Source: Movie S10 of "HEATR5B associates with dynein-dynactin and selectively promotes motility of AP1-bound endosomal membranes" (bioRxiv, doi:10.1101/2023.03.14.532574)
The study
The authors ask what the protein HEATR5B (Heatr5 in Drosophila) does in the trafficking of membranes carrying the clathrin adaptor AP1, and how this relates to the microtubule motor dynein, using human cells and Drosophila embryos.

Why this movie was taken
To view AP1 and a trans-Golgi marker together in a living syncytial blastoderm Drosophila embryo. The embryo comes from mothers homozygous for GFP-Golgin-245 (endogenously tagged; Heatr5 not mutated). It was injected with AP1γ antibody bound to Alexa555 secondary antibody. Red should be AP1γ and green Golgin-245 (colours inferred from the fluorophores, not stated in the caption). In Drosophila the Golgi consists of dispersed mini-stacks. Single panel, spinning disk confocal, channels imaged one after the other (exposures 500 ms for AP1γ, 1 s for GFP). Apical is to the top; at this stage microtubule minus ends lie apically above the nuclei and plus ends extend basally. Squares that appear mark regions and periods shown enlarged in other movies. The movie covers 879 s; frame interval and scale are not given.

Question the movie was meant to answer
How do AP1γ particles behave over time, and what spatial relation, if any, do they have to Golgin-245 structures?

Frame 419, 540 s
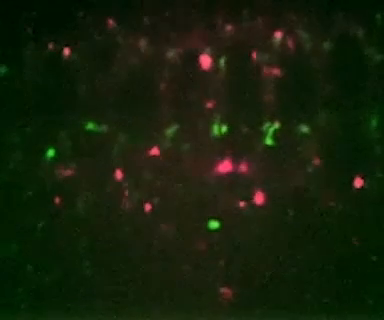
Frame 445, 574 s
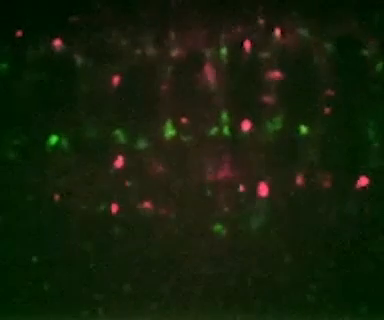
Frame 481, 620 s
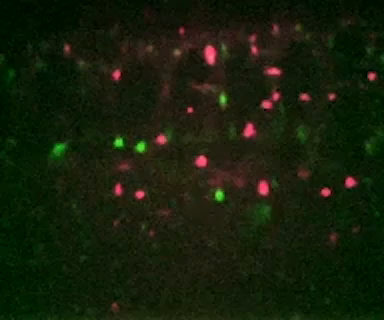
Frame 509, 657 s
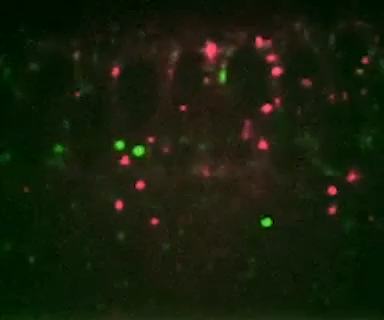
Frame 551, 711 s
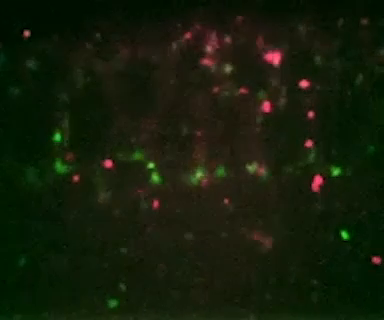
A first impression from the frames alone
The perinuclear Golgi layer descends basally while the apical membrane layer stays at its depth. Seen: individual Golgi bodies look almost fixed over seconds, but across the contact sheets the Golgin-245 layer under the nuclei lies progressively deeper. It is shallow at 526-577 s, a little deeper at 627-677 s, clearly deeper at 703-728 s and deepest at 796-853 s. By eye the total descent is about one nucleus-to-nucleus spacing. The AP1γ and Golgin-245 signals near the apical surface stay at about the same depth, so simple drift of the whole field does not explain it. The layer is partly made of different elements over time, and the largest step (677-703 s) coincides with such a turnover. Established: nuclei elongate along the apicobasal axis early in cellularisation in Drosophila. Inference: the Golgi layer may be coupled to the basal pole of elongating nuclei, or to the microtubule basket around them. This slow reorganisation is not in the notes, and it would also shift the baseline for scoring particles as apical or basal.

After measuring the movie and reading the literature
Sinking Golgi line probably reflects a changing slice
In one living fly embryo a line of Golgi bodies under the nuclei appears to sink by about 7 micrometres in under seven minutes, but no single Golgi body sinks that fast and the nuclei above it are exchanged for a deeper-lying row, so the optical slice has probably moved; a slower real sinking of single Golgi bodies may remain.

What cannot be tested comes first: this is one embryo in a single plane with no nuclear marker, so a shift of the optical section is inferred, and no other opened movie shows the Golgi independently.

The blastoderm should be one layer of nuclei with Golgi mini-stacks mostly basal to them, as the fixed embryos in the source show. The first reader saw the line of Golgin-245 bodies sink and suggested that it rides on the basal poles of elongating nuclei.

The sinking is in the pixels. The band falls from 120 px at 465 s to 185 px at 853 s, 19.7 px per 100 s, about 7 um on an inferred scale. The apical edge moves early (10 to 26 px, 336-569 s) but then stays put while the band sinks another 56 px.

The nuclei do not support the explanation. Their dark shadows lie in two tiers. Around 550-600 s the line lies under the upper tier. Between about 600 and 760 s those nuclei shrink and fade and a lower tier takes over; the line then lies under that. With all shadows linked automatically, the basal edge rises in 10 of 12 tracks, and in 10 of 12 and 10 of 11 at two other thresholds, opposite to the line. Part of the upper-tier rise may be fading; in the lower tier top and bottom mostly rise together.

Single Golgi bodies give a second part. Of 30 long-lived bodies near the line, 27 sink, at a median of 9.1 px per 100 s, but 0 of 30 as fast as the line; other thresholds agree. So about half of the line's speed comes from replacement by deeper bodies. That much is seen; its cause is not.

The best explanation (about 0.65) is an oblique plane that shifts relative to the embryo. The Methods say the plane was set closer to the surface here because the Golgi signal is dim. Evidence against it as the whole story: the apical edge should also shift and does not after 569 s; 12 of 13 bodies below the line also sink while only 8 of 20 apical ones do; 9 of 10 AP1 tracks between the apical zone and the line moved down; and a field-wide edge measurement went down with the band, though it hops between tiers. Some real basal movement or sample motion must be added.

Nuclei are known to move basally by 5-8 um over stage 5 (the nearest paper opened). The source does not report the descent in the text or in Figs 7, S10 and S13. What remains is a caution: depth over minutes in this movie needs a z-stack.

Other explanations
1. Golgi carried by the basal pole of elongating nuclei (first reader): about 0.05. Against: basal edges rise in 10 of 12 nuclear tracks; the lower-tier nucleus at x90 keeps its length (64 to 63 px). Caveat: a fading shadow shrinks at a fixed threshold, so the upper-tier rise is partly contrast loss; the lower tier, where top and bottom rise together, is the cleaner evidence. True poles may be outside the plane.
2. Genuine basal movement of Golgi and cytoplasm as the main cause: about 0.25. For: 27 of 30 and 12 of 13 bodies sink at about 9-11 px/100 s (about 0.6 um/min) while apical ones do not (8 of 20). Against: that is under half to about half of the band's rate, and it does not explain the exchange of nuclei.
3. Whole-field drift: under 0.05; apical edge static after 569 s.
4. Bleaching, gain, splicing: under 0.02; green fades smoothly.
5. Nuclei truly staggered in depth instead of an oblique cut: cannot be excluded without a z-stack; fixed embryos shown have one row. The line would still lie under different nuclei at start and end.

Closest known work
Nearest, opened: PMC1794437: in living embryos nuclei move basally by 5-8 um during stage 5 and elongate. Same: slow inward movement in the blastoderm. Differs: nuclei, not Golgi; over stage 5, not 7 min; nuclear sections here do not sink. Left as new: only the possible slow sinking of single Golgi bodies, untested for cause.
PMC1698916 (opened): Lava lamp-stained Golgi particularly basal in cellularising embryos; fixed, no descent.
PMC5511145 (opened): Golgi more abundant basally; cites apical Golgi transport in cellularisation.
PMC10445802 (opened): live trans-Golgi motility, microtubule- and Klp98A-dependent; no depth of a layer in the passages read.
PMC10690479 (opened): journal version; nothing on this.
Lava lamp papers (Sisson 2000, PMC2169433, unavailable; Papoulas 2005) known only through citations.

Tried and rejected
Field-wide nuclear edge: correlates weakly with the band (rho 0.61 after 400 s) and its slope was +17.6 px/100 s, i.e. downward like the band, against my reading; it hops between tiers and failed at 802 s, so single nuclei were followed instead. Block registration: nuclear bands -4 to -5 px/100 s (up), but y 130-190 gave +2.3 and y 190-250 +0.7 (down), with large jumps in the deepest band. A 10-px synthetic shift was recovered. The band before about 400 s (y 91-96) is dominated by two bright bodies and was not used. A pure focus shift was rejected as sole cause. S7 boundary unreliable. Searches found no paper on descent of a Golgi layer under blastoderm nuclei; open papers only.

